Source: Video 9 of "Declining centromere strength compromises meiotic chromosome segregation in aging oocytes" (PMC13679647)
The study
The authors examine centromeres and spindles in oocytes from young and older female mice. They deplete the centromeric histone CENP-A from fully grown, prophase-arrested oocytes by TRIM-Away (injected anti-CENP-A antibody plus TRIM21 mRNA, which targets the protein for degradation), then release them from arrest and film live.

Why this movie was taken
It belongs to a four-movie set comparing control-IgG and CENP-A TRIM-Away oocytes, each expressing either mNeonGreen alone or mNeonGreen-CENP-C. This one is a CENP-A TRIM-Away oocyte (commercial antibody) expressing mNeonGreen alone, the tag without CENP-C. Magenta is H2B-mScarlet, marking chromosomes; no other channel is labelled in the frames. Single panel, confocal z-stacks (about 70 µm deep) every 6 min; whether frames are projections is not stated for this movie. Filming starts at germinal vesicle breakdown (GVBD); printed clock 0.0 to 13.3 h. Scale bar 10 µm.

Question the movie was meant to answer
How do the chromosomes move and distribute over time during meiotic division in an oocyte targeted for CENP-A degradation and given only mNeonGreen?

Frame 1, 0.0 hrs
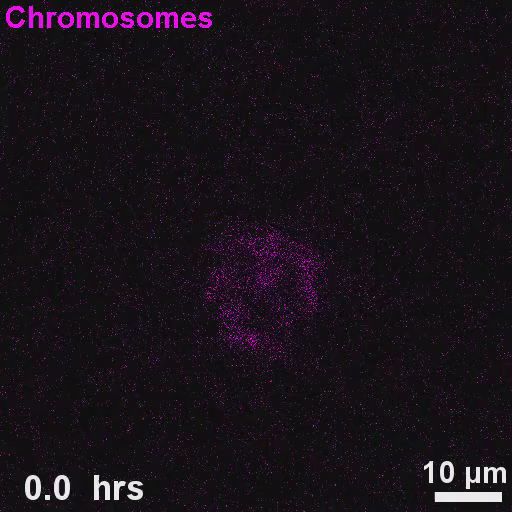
This is a fully grown mouse oocyte leaving prophase I arrest, with its 20 bivalents (paired, recombined homologues) about to be handed from the nucleus to a spindle. Mouse oocytes lack centriolar centrosomes, so microtubules normally grow from many organizing centres and around chromatin, then become bipolar over several hours. Kinetochores, built on CENP-A nucleosomes through CENP-C, attach bivalents to those microtubules. In normal oocytes the bivalents align, homologues separate roughly 6 to 11 h after GVBD (at 6.3 h in the companion control given the bare tag), one set leaves in the polar body, and the egg arrests at metaphase II. Here CENP-A has been targeted for degradation and only the bare tag supplied, so the movie asks how chromosomes behave when the kinetochore's foundation is attacked without added CENP-C. Depletion itself cannot be seen here.

At GVBD the chromatin still occupies a nucleus-sized territory: H2B-mScarlet is spread in faint patches over roughly 20 µm, stronger along parts of the rim, with darker areas inside, one of which may be where the nucleolus sat. No gathered mass or plate has formed, as expected before a spindle has collected the bivalents. The signal is too weak to resolve individual bivalents or judge condensation. The spindle is unlabelled and the cytoplasm barely visible, so their state must be inferred.

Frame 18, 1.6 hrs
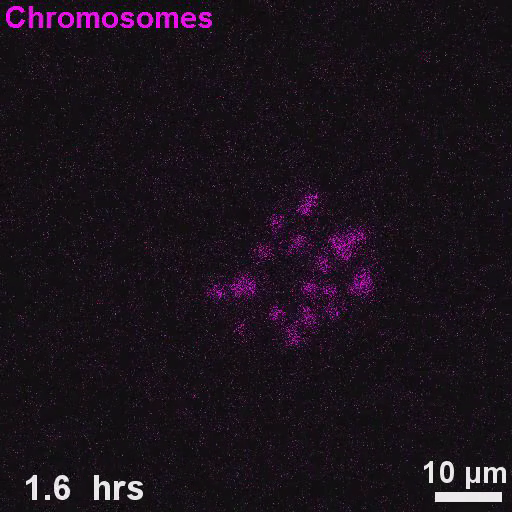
The bivalents have condensed, drawn together and then dispersed as separate bodies, the usual opening of prometaphase in this cell type. In the first 0.7 h, the diffuse chromatin resolves into brighter clumps and packs into an uneven mass about 13 µm across its short axis. By 1.0 h one body lies well outside the main group, and by 1.6 h roughly 15 bodies are scattered over about 25 µm. The larger ones are probably several of the 20 bivalents overlapping.

In normal mouse oocytes, a microtubule ball grows among the chromosomes at this stage and pushes them outward, largely through their arms, before stable kinetochore attachments form. The companion control oocyte scatters its bivalents just as widely at this age, so the spreading says little yet about CENP-A loss; only later failure to gather would argue for weakened kinetochores. No belt or plate has formed. The whole group also travels about 15 µm through the cytoplasm by 1.2 h and comes more than halfway back by 1.6 h. The oocyte, faintly outlined by unbound reporter in its cytoplasm, stays put, so forces inside the cell, perhaps from actin or microtubules, probably move the group.

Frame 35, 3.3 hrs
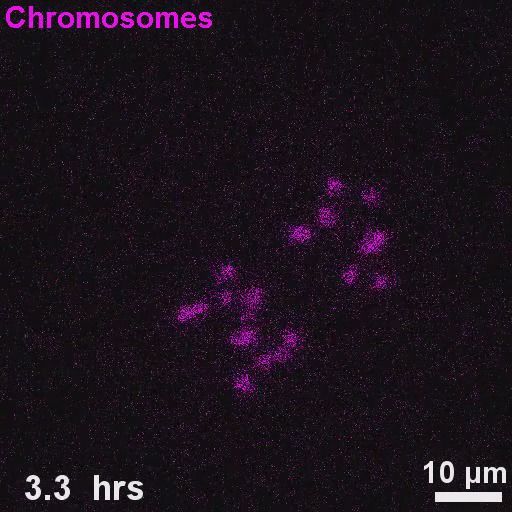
The bivalents are still not congressing; they keep rearranging and by 3.3 h have sorted into two groups. At 1.9 h many lie around the edge of a roughly 20 µm territory with few inside, which would fit chromosomes carried on the surface of a microtubule ball. That arrangement does not settle into a stable belt: a large cluster forms at one side by 2.5 h, loosens by 3.0 h, and then, within about 20 minutes, a gap of some 12 µm opens across the middle. About seven bodies lie on one side and eight or nine on the other, spanning over 30 µm.

This is probably too early for anaphase, and no plate preceded it. One guess is that the spindle is elongating and carrying intact, poorly attached bivalents toward opposite poles. In normal oocytes, bivalents usually gather near the spindle equator around this time, so the split hints at weak kinetochore function. It may be transient, and the spindle is unseen.

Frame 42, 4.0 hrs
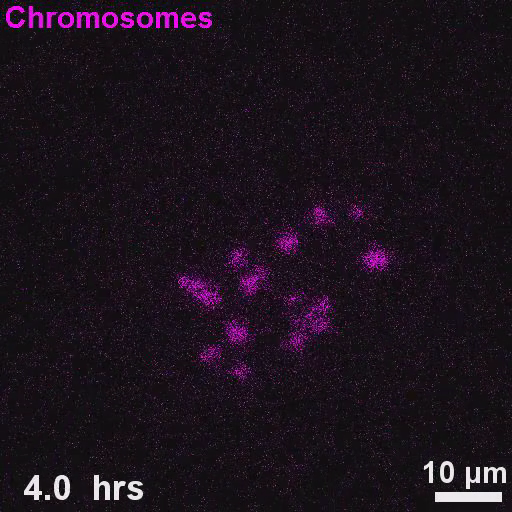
The bivalents undo the two-group split without congressing: several move back into the gap, so the separation was transient and not homologue segregation. By 3.5 h single bodies bridge the space along one flank and reach into it along the other. By 3.8-3.9 h the set outlines an elongated, fairly empty-centred territory. This would fit bivalents sliding along the surface of an unseen microtubule mass, probably through their arms and brief lateral contacts, rather than being held at its equator.

At the most dispersed moment, about 3.7-3.8 h, some 17 or 18 bodies can be told apart, closer to 20 intact bivalents than to 40 separated homologues. At 4.0 h several have clumped on one flank while three stay at the far end, and the set still spans about 30 µm, down slightly from 34. Such shuffling without a belt fits weak kinetochore attachment, but slow spindle assembly could also produce it.

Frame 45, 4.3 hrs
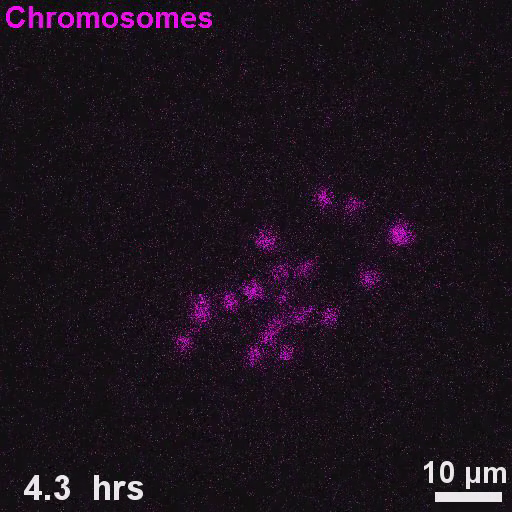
The bivalents spread out again rather than congressing, so the partial gathering around 4.0 h did not hold. The flank clump first stretches toward the middle at 4.1 h and has broken up by 4.2 h, with separate bodies now between it and the far end. The brightest far-end body moves about 5 µm farther out over the interval, and the whole set lengthens from about 30 to 36 µm. This slow drift would fit an elongating microtubule mass carrying poorly anchored bivalents outward, though the spindle is unseen.

By 4.3 h several bodies lie in the formerly open middle, but their chain runs roughly along the long axis of the set, whereas a metaphase plate would lie across the spindle. In a flattened view, they may still be on its surface. About 17 bodies are distinguishable, again favouring intact bivalents. Repeated clumping and release suggests attachments that form but do not persist, probably from weakened kinetochores; delayed spindle assembly remains possible.

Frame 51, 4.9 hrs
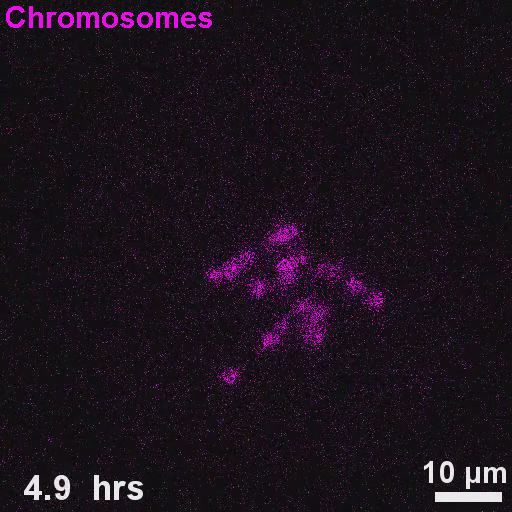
The bivalents now draw together from the ends, reversing the lengthening described earlier, but they still do not align. The set shortens steadily from about 36 to 24 µm in 0.6 h. The far-end bodies return toward the rest, while those at the opposite end close in and clump. The brightest far-end body is better read as several overlapping bivalents: at 4.5 h three bodies lie there, after a neighbour joins. They re-merge, and by 4.9 h form a short chain reaching the main group.

The bivalents could be pulled inward by new, partial attachments, or the unseen microtubule mass could be shortening. Tilting of its long axis toward the viewer would also shorten the set, particularly as its outline has become about as wide as long. Clumps pointing in several directions, and one body roughly 7 µm from its nearest neighbour, argue against a plate. The compaction somewhat weakens the case for permanently failed gathering; whether it holds will be telling.

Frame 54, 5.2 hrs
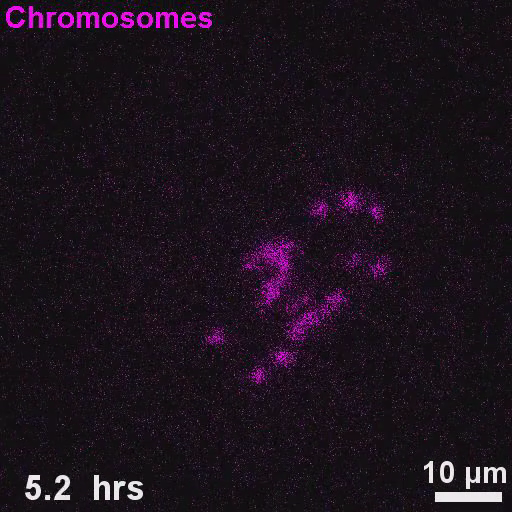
The bivalents lose the compaction they had reached by 4.9 h and spread along the set's long axis once more, so that gathering was not the start of stable congression. The set lengthens from about 24 to 30 µm, most of it in the first 12 minutes. By 5.1 h its middle has opened, and by 5.2 h three bodies have moved beyond the main group at one end, while another three trail at the other. Between them, a curved clump and a chain lie on opposite flanks.

This hollow outline again fits bivalents riding the surface of an unseen elongated microtubule mass. Probably the contacts that drew them in were too weak or short-lived to hold them at an equator, as expected with impaired kinetochores, though slow spindle assembly still fits. If the mass had tilted toward the viewer earlier, its tilting back could explain part of the lengthening. About 15 bodies are distinguishable, several likely overlapping, which gives no sign that homologues have separated.

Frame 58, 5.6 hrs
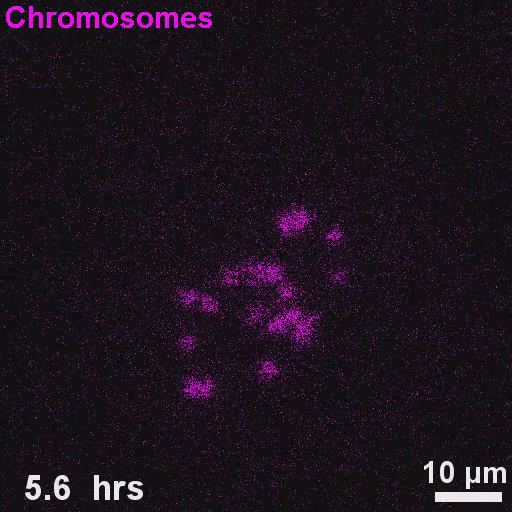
The bivalents make their first partial attempt at alignment, but nearly half stay off the would-be equator. At 5.3 h the set lengthens to about 34 µm and the two flank groups begin closing the hollow middle. By 5.4 h about eight bodies form a ragged band across the set's long axis, with roughly four beyond it on each side. The flattened view could exaggerate this alignment.

The band persists to 5.6 h but becomes looser and curved, about 14 µm long, while the set shortens back to about 31 µm. Bivalents seem to move both ways: one body from a flank apparently joins the band, while another leaves its edge and merges with the end group. Probably some kinetochores or arms still generate centring forces, but attachments are too weak to hold every bivalent. This softens the case for complete congression failure; late congression remains possible. About 16 bodies are distinguishable, so homologues have probably not separated. The whole set also moves roughly 7 µm, while the oocyte's faint outline stays in place, so the unseen spindle is probably shifting within the cell rather than being carried by drift.

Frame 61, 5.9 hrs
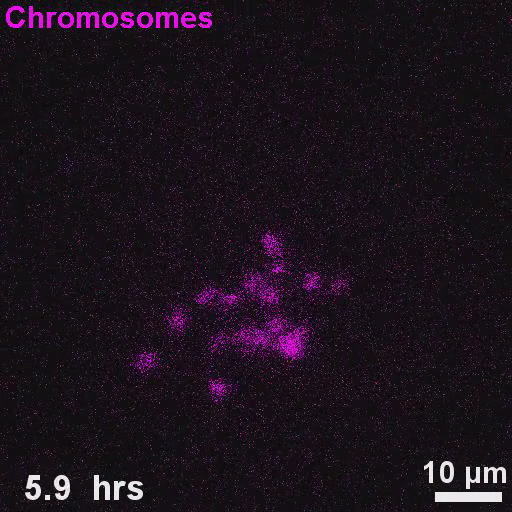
The bivalents lose the ragged band seen at 5.4-5.6 h, so that first alignment was not stable congression. By 5.7 h the curved band has broken up into several clumps, and by 5.9 h the bivalents lie in two loose, roughly parallel rows some 7 µm apart. The denser row is about 13 µm long with a bright, probably overlapping clump at one end, and at least four bodies lie outside both rows.

The set shrinks along its former long axis, from about 31 to 23 µm, as bodies at both ends draw inward, yet widens across it to about 31 µm, with one body trailing outward. This could be an unseen microtubule mass turning, or bivalents sliding over its surface on short-lived contacts. Either would fit weak kinetochore attachment, though slow spindle assembly still could. The two rows are uneven, no full plate preceded them, and only about 15 bodies are distinguishable, so homologue separation is unlikely.

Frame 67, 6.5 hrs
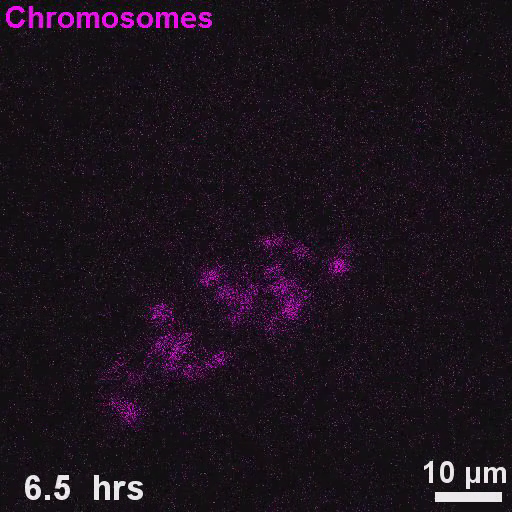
The bivalents briefly gather more tightly than before, then appear to enter anaphase I without ever having formed a full plate. From 6.0 to 6.2 h the two rows merge, and by 6.3 h many bivalents form a broad mass about 15 µm long, though seven or eight bodies remain outside. One body probably leaves its edge at 6.2 h and travels some 11 µm outward in 0.3 h. From 6.4 h the mass breaks into dimmer, more numerous patches and streaks, and by 6.5 h two ragged groups lie about 7 µm apart. Fainter, more numerous bodies are what separating homologues should give, although blur during fast movement could also dim them. The timing fits too, since the companion control oocyte starts anaphase at 6.3 h, but from a compact plate.

The set lengthens from about 31 to 40 µm, its longest so far. Its centre lies about 9 µm from the oocyte's at 6.4 h and its leading bodies are within about 4 µm of the cell edge, so the unseen spindle has probably migrated toward the cortex, where a polar body would form. The persistent scatter up to this point, unlike in that control, fits weak kinetochore attachment better than slow spindle assembly.

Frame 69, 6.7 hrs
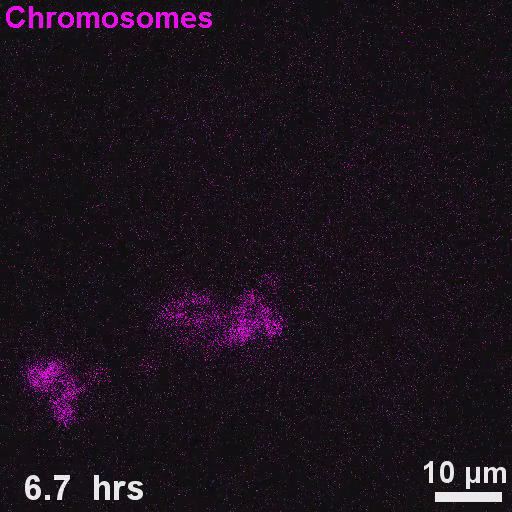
The oocyte is carrying out anaphase I and starting to push out its first polar body, although the chromosomes never lined up. From 6.5 to 6.7 h the distance between group centres grows from about 17 to 27 µm, and the clear gap between them widens to roughly 13 µm as scattered bodies close in on each group. In the same 12 minutes the rounded main body of the oocyte, outlined by a faint haze of reporter in its cytoplasm, shifts about 7 µm away from the smaller group, which now lies outside that outline in what is probably a cytoplasmic bulge. The larger group, about 19 µm long, stays inside.

The split is uneven: the smaller, outer group is about 10 µm across and holds some 40% of the chromosome signal, an approximate figure because bodies overlap. One or two faint bodies lie between the groups, possibly laggards. Weak kinetochores may have signalled poorly to the spindle checkpoint. In other mouse oocytes, loss of the kinetochore protein Spc24 removes Mad2 and hastens division [PMC5342138], and Ndc80-deleted oocytes enter an aberrant anaphase from unstable spindles [PMC7253481]. The clumping hides whether every homologue pair parted or some intact bivalents were sorted to one side.

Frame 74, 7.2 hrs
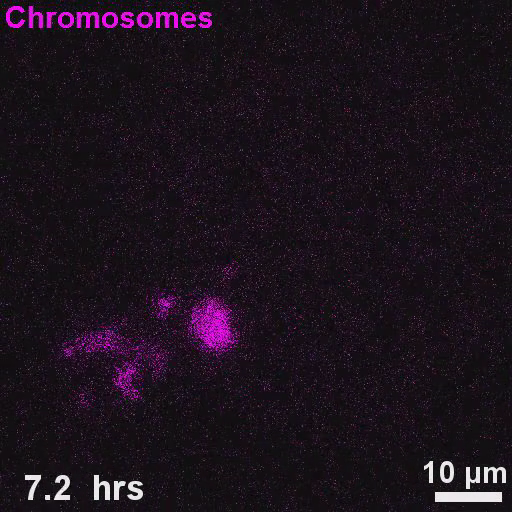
The two chromosome sets now lie in different compartments and behave differently: the larger set, kept in the oocyte, packs tightly, while the smaller set, in the forming polar body, loosens. From 6.7 to 7.0 h the retained set contracts from about 19 µm long into a dense mass, and by 7.2 h it is a smooth clump about 7 by 8 µm in which no bodies can be resolved. The outer set opens into a changing arc, then scatters over roughly 16 µm, beyond the edge of the oocyte's main body.

Tight packing of the retained set need not be a defect. In the companion control both sets form smooth clumps for nearly an hour after anaphase, and in tubulin-labelled CENP-A TRIM-Away oocytes both sets cap the ends of the anaphase spindle. The early loosening of the outer set is less usual and may reflect poor hold on the microtubules.

Segregation looks untidy: a tail trails from the retained mass toward the polar body until 7.1 h, and at 7.2 h a separate body lies between the sets but inside the oocyte, possibly a laggard. The sets' centres close from about 27 to 16 µm, mostly in the last step, perhaps as the anaphase spindle comes apart.

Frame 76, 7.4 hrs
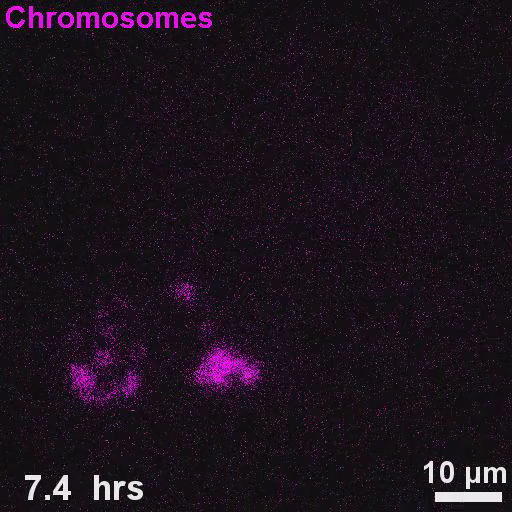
The chromosomes stay divided between oocyte and polar body, and the retained set starts to loosen. It moves about 7 µm and by 7.4 h has spread from a smooth clump into a lobed mass some 10 µm long. In the companion control the retained set also begins to open at 7.4 h, so this is probably the normal passage from anaphase I toward meiosis II rather than a sign of failed division.

The polar body set rearranges by 7.3 h into a hollow ring of arcs about 12 by 15 µm, and by 7.4 h is a U of two brighter clumps with fainter bodies trailing off. This would fit chromosomes carried on the surface of a microtubule mass inside the polar body, as seen in tubulin-labelled CENP-A TRIM-Away oocytes.

The separate body joins neither set and lies about 10 µm inside the oocyte's edge. Its distance from the retained mass grows from about 8 to 13 µm, mainly because that mass moves away. It may be poorly attached, as expected with weak kinetochores; whether it is a homologue or an intact bivalent cannot be told.

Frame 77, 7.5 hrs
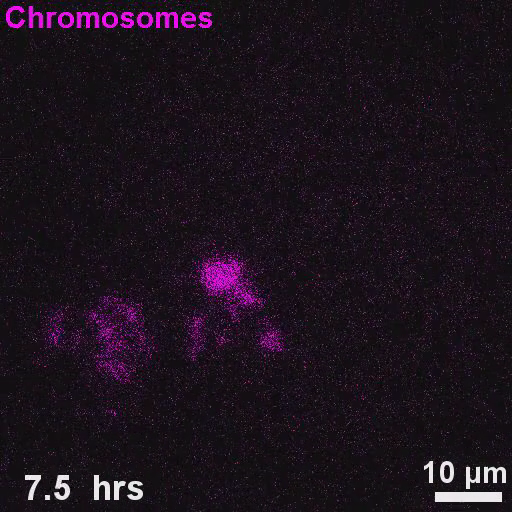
The retained set moves abruptly inside the oocyte and leaves chromosomes behind, so its hold on them looks uneven. In about 6 minutes it shifts some 14 µm, away from the nearby cell edge, becoming a round mass about 6 µm across with a short tail. A separate body about 12 µm away and a faint streak and spot lie near its former position, so the mass has probably shed chromosomes. Some may simply have been hidden in the clump and become visible as it moved.

The oocyte's faint outline does not shift or change size over this step, so the turn of about 30° in the axis joining the two sets reflects movement of the retained mass within the cell, not drift. A new or collapsing microtubule array could pull it, but neither is visible. The sets' centres stay roughly 18 µm apart. Outside the oocyte, the polar body set's U becomes a dimmer patch about 8 by 13 µm, with a body off its outer side.

The lone body seen at 7.4 h can no longer be followed: it may have joined the mass or become the streak.

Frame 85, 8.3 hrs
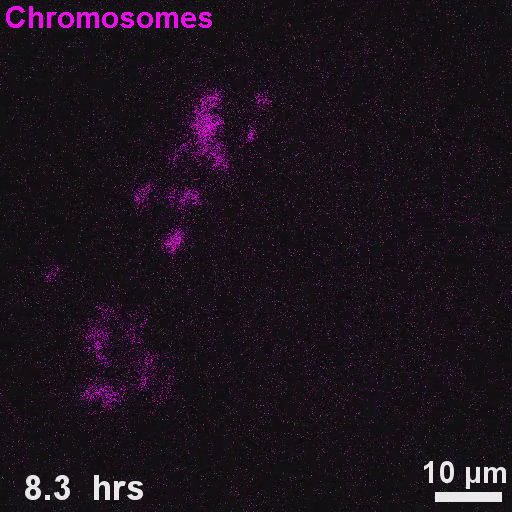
The retained chromosomes reopen into individual condensed bodies, which probably marks entry into meiosis II, about 1 to 1.5 h after anaphase. The mass still holds at 7.6 h, opens into several bodies by 7.8 h, becomes a curved chain by 8.0 h, and by 8.3 h is a ragged clump about 12 µm long with small bodies beside it. The companion control also opens its clump at 7.4 to 7.8 h, so the opening itself is normal; the ragged, strung-out result is not. Probably a new microtubule array is moving weakly held chromosomes.

The sets' centres stay about 18-23 µm apart until 8.2 h, then reach roughly 36 µm as the retained set moves through the oocyte. The whole array spans about 50 µm, but it is not one spindle: one set lies in the oocyte and the other in the polar body. Three or four bodies trail between them, inside the oocyte, and so belong to the retained complement. The smallest bodies might be separated homologues, but overlap prevents a useful count. The polar body set keeps its hollow, shifting outline, with about a third of the chromosome signal, and forms no plate.

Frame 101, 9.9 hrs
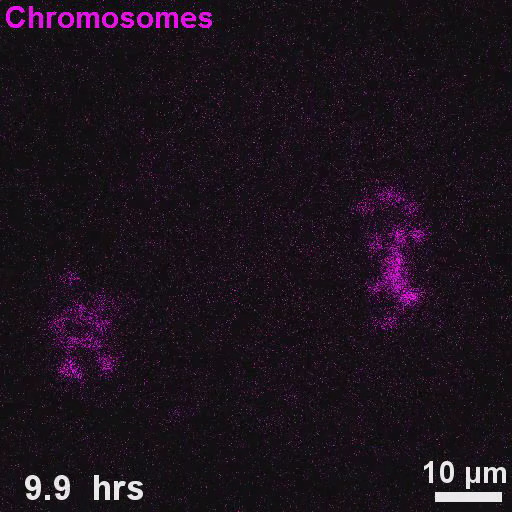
The egg fails to build a metaphase II plate: its chromosomes stay scattered and roam through the cytoplasm. The trailing bodies have left the gap by 8.6 h, most apparently pulled in by the egg's set, so they were not permanently left behind. That set trails three bodies by 8.8 h, strings out to about 28 µm by 9.6 h, then shortens to about 21 µm. In the companion control, the egg's chromosomes form a compact plate by about 9.3 to 9.8 h. The scatter here fits weak kinetochore attachment persisting into meiosis II.

The egg's set also travels roughly 34 µm in an arc across the oocyte, and the sets' centres move from 37-39 µm apart until 9.1 h to 44-48 µm. The oocyte's outline does not move with it, so an unseen spindle is probably wandering, perhaps because it is poorly anchored at the cortex. The polar body set stays nearly in place, outside the oocyte's edge, as a shifting, hollow cluster about 20 µm across with about a third of the chromosome signal. Each set is probably moved by its own microtubules. Whether every homologue pair separated remains unresolved.

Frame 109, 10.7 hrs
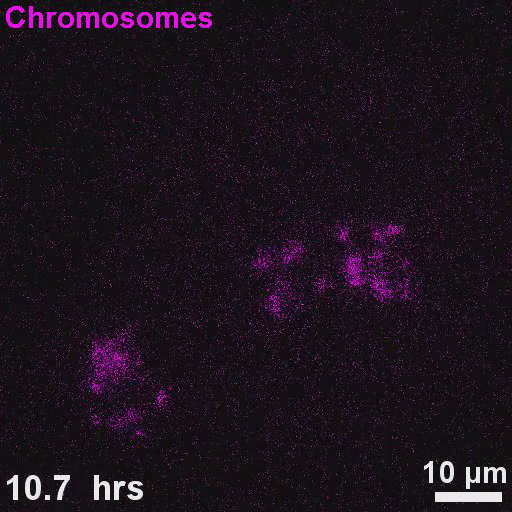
The egg's chromosomes keep being reshuffled in meiosis II and now split into two groups, as the whole complement did near 3.3 h, without first forming a plate. Its bodies loosen by 10.2 h, partly regather, and outline a hollow cluster about 20 µm long at 10.4 h. Within about 0.2 h the long axis turns by roughly a right angle. By 10.7 h the set spans some 25 µm, with three bodies at one end, the larger group at the other and a single body between. Probably a meiosis II spindle is rotating or elongating beneath weakly held chromosomes.

The polar body set is active too: it stretches to about 20 µm at 10.4 h, then gathers into a clump with several bodies apart. In tubulin-labelled CENP-A TRIM-Away oocytes the polar body contains its own microtubules, which would explain such movement. The sets' centres approach from about 48 to 37 µm because the egg's set moves toward the middle of the cell. No chromosomes cross the oocyte's edge visibly, and the polar body keeps about a third of the signal, so the division holds. Overlap in the egg's set leaves open whether all homologues separated.

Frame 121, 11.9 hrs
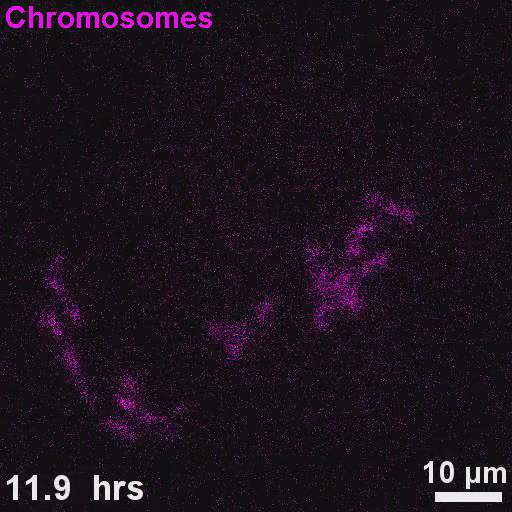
The egg's chromosomes are being pulled out into a string rather than held at an equator, so late congression has not rescued meiosis II. The set shuffles at about 22-24 µm until 11.1 h, then lengthens steadily to some 36 µm. At 11.5-11.7 h a trail of bodies links its ends, and by 11.9 h a cluster of a few chromosomes has parted from the main mass, leaving a gap of roughly 6 µm. Probably an elongating spindle carries weakly anchored chromosomes outward; in tubulin-labelled CENP-A TRIM-Away eggs, chromosomes lie spread along unusually long meiosis II spindles.

The polar body set briefly forms a band about 19 µm long at 11.3 h, perhaps a partial plate or a row seen side-on, but it breaks up by 11.5 h. By 11.9 h it is a thin arc spanning 30 µm that follows the curve of the oocyte about 8 µm outside its edge, as it would if the polar body were flattened against the egg. The sets' nearest edges approach from about 21 to 10 µm, across the cell boundary and without visible exchange. Many bodies look like slender strands at 11.9 h; stretched arms, end-to-end alignment or movement during the z-stack could explain this.

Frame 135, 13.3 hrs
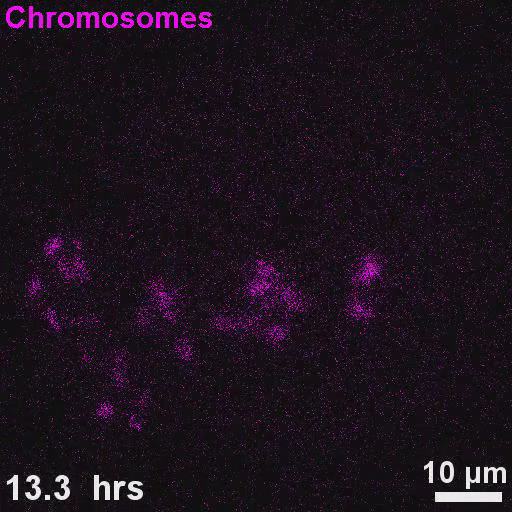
The egg ends the movie with its chromosomes still unaligned and the first polar body still holding its own set. The egg's set splits into three groups by 12.6 h. From 12.8 h the group nearest the polar body breaks up, and by 13.3 h a few of its bodies lie only about 5 µm from the polar body set, yet they remain on the egg's side of the boundary. The share of signal in the polar body stays near a third throughout, so the sets come close without visible exchange, and cytokinesis was probably completed. The membrane itself is not labelled.

The polar body set changes too: by 12.4 h its strands have become separate rounded bodies, so the slender forms at 11.9 h were transient. It forms a hollow cluster about 12 by 23 µm at 12.6 h, then opens into an arc.

The egg's chromosomes extend over more than 30 µm, and both sets together over some 53 µm. In the companion control, the egg at this time holds a single compact plate. Microtubules probably still move the chromosomes without lasting kinetochore attachment. Roughly 22-25 bodies at 12.6 h hint that some homologues separated, but bivalent lobes could be counted twice.

